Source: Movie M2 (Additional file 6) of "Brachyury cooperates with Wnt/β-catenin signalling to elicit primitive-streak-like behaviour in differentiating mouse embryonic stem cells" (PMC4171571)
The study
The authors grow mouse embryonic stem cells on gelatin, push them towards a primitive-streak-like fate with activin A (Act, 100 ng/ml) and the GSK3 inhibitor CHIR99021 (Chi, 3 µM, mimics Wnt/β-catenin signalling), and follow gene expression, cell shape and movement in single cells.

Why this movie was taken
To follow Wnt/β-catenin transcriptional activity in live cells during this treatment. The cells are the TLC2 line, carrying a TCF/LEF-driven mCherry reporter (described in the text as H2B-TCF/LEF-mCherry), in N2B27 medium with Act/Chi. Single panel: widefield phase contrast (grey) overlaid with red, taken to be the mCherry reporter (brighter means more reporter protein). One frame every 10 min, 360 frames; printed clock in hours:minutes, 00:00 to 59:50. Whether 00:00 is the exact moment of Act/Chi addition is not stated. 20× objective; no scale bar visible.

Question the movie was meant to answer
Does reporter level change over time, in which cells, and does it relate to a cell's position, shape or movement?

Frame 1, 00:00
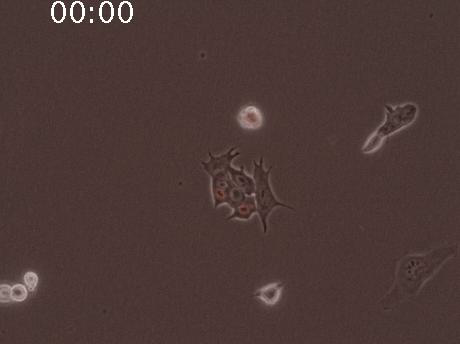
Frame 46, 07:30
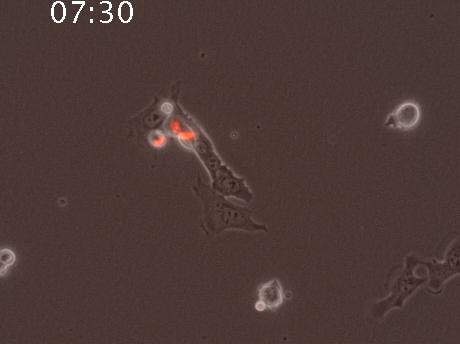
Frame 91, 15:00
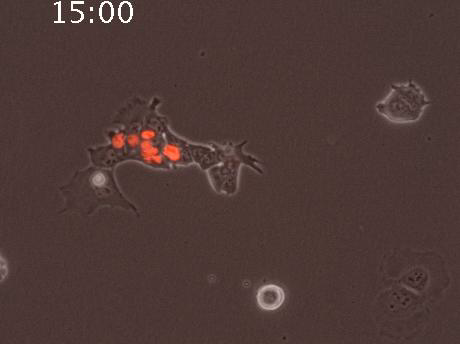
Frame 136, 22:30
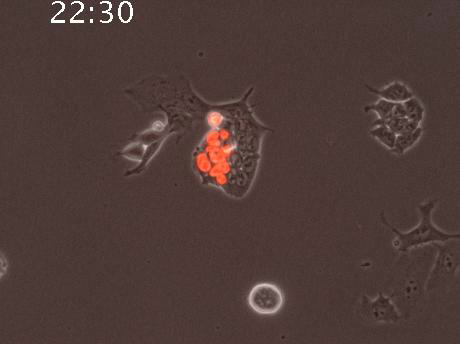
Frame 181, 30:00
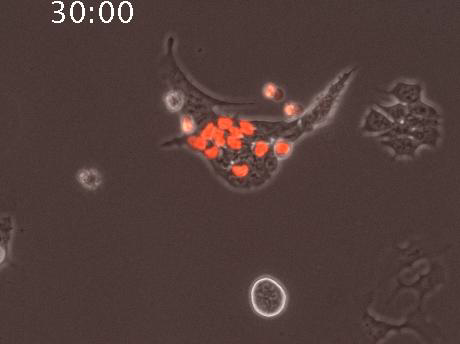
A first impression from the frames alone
Touching cells in the same Chi medium keep opposite reporter states through many divisions. Seen: two border cells found a bright family, while adjacent dark cells and two other dark masses stay near background for almost 60 h and still grow. No dark cell is seen ramping up the way the founders did from 00:00 to 07:00; every later bright signal within dark territory can be read as an arrival. Known: GSK3 inhibition should stabilise β-catenin in every cell. Inference: either the cells differ heritably in TCF/LEF competence (TCF7L2/TCF7L1 repression, β-catenin held at junctions, pluripotency state), or the reporter is silenced or lost in the dark cells. The behavioural difference (masses versus dispersing cells) argues against an entirely trivial silencing artefact but does not exclude it.

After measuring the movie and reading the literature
Touching stem cells keep opposite Wnt-reporter states
In one filmed colony of drug-treated mouse stem cells, two faintly glowing cells founded the bright Wnt-reporter family while the roughly five dark cells touching them founded a mass that stayed dark for the rest of the 60 hours, but whether the dark cells lack the signal or only lack a working reporter was not tested.

First, what is missing: no test here separates real Wnt differences from a dead reporter. Axin2, nuclear beta-catenin, transgene integrity and re-challenge were not measured, the only other movie carries a different reporter, and there is one mixed colony. The cause is therefore untested.

The contrast itself is seen. Two of two faint border cells, already positive at 00:00, rise about six-fold by frame 40. They become four nuclei by frame 47 and about eight or nine by frames 95-101, with no recruit seen. About five dark neighbours are present at the start, and none is seen to ramp in 17 h, though they were not tracked one by one. Afterwards crowding, death and immigration prevent a clonal test. The main dark mass, a right-hand colony and a sphere stay close to background throughout, but not always at zero: three-unit excesses occur, up to about 4% of bright nuclei. The floor is not clipped. Two of two red cells over the dark mass at frames 264-281 came in from its edge.

One case was missed by the first reader. A rounded cell about as red as the founders lands at frames 12-13, with its signal conserved, and gives two faint nuclei that do not rise to frame 40; one is still faint at frames 91-103. It may be a reporter-positive cell that does not respond. It may also be autofluorescent or partly silenced, its identity between frames 40 and 91 rests on position, faint peaks are higher where it touches bright cells, and it is lost after about frame 114. A red floating cell at frame 4 shows such objects exist.

The argument that dark masses and bright dispersers behave differently is weakened by dark motile cells.

The paper reports low heterogeneous starting expression and a rise in cells that later disperse. Fig 4I peaks at about 38% positive, which fits a non-responding majority, while Fig S4E shows many positive nuclei, which does not fit easily. Persistence and inheritance are not discussed.

The nearest paper, from the same lab, found that not every cell activates the reporter and that Axin2 was detected only in mCherry-high cells, in serum+LIF. Inherited transcription levels in mESC families are known too. What is left as new is a live view of this heterogeneity under Act/Chi and one faint, possibly refractory cell. Inherited competence is my best guess at about 50%, against about 35% for a silenced or lost reporter.

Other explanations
(1) Reporter silenced, lost or of mixed copy number in dark cells, about 35%. For: near-zero signal for 60 h under a GSK3 inhibitor, in whole colonies; dark cells can be spindle-shaped and motile, as if responding without reporting. Against: Axin2 followed mCherry in the earlier sort, in other conditions. The one faint cell is weak evidence, since a partly silenced copy would look the same. (2) Dark cells are partly differentiated or another cell type, about 10%; likelier for flat and spindle cells than for the compact masses. Untested. (3) Packing holds beta-catenin at junctions: would be a mechanism inside the leading reading. Against packing alone: bright cells were packed in the same colony for about 30 h, and flat dark cells stayed dark. (4) Display threshold, under 5%: floor unclipped, signals of 5-10 units detected. (5) For the faint cell only, autofluorescence or ill health, about 40%: another rounded red object (about 10,400) crosses the field at frame 4 alone, so red floating cells exist. About 5 other rounded or compact objects at frames 1-10 read near 0, and the faint signal looks nuclear and persists about 15 h after spreading.

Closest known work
Nearest: PMC3798188 (opened, passages), same lab, same kind of mCherry Wnt reporter line: not every cell activates it; Axin2 detected only in mCherry-high cells. Same: responder/non-responder heterogeneity. Differs: serum+LIF or retinoic acid, sorted snapshots, no live lineage under Act/Chi. Left as new: a 60 h live view of touching bright and dark families under a GSK3 inhibitor, and one faint cell that did not rise. Also opened: PMC6418128, transcriptional level inherited in mESC families over two generations, citing low-NANOG cells without onset for 70 h; not a Wnt reporter. PMC6353868, Wnt activity lost with passage, CHIR activates 7TGP, infected cells selected for homogeneous reporter; population FACS. PMC3017038, parent TCF/Lef:H2B-GFP mouse, heterogeneous levels and perdurance. PMC3817399, no reporter match. Opening of abstract only: PMC7969605, human ES lines. Faunes et al. 2013, which describes use of this reporter line, was not found in the search and not read.

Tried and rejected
Display clipping: rejected. Colour bleed for the faint cell: rejected at frames 91-97 only; not excluded where it touches bright cells. Dark cells switching on inside the main mass at frames 264-281: 2 of 2 red cells traced to the edge. Earlier claim that dark areas are always under 1%: narrowed to at most about 4% after per-mass patches. Earlier worry about the object at (227,222), frame 4: it is a bright red floating cell seen in that frame and not in 3 or 5, not the clock. Automated peak counts undercount crowded nuclei and were not used for lineage. M1 as control: wrong reporter. Behaviour as evidence against silencing: weakened.

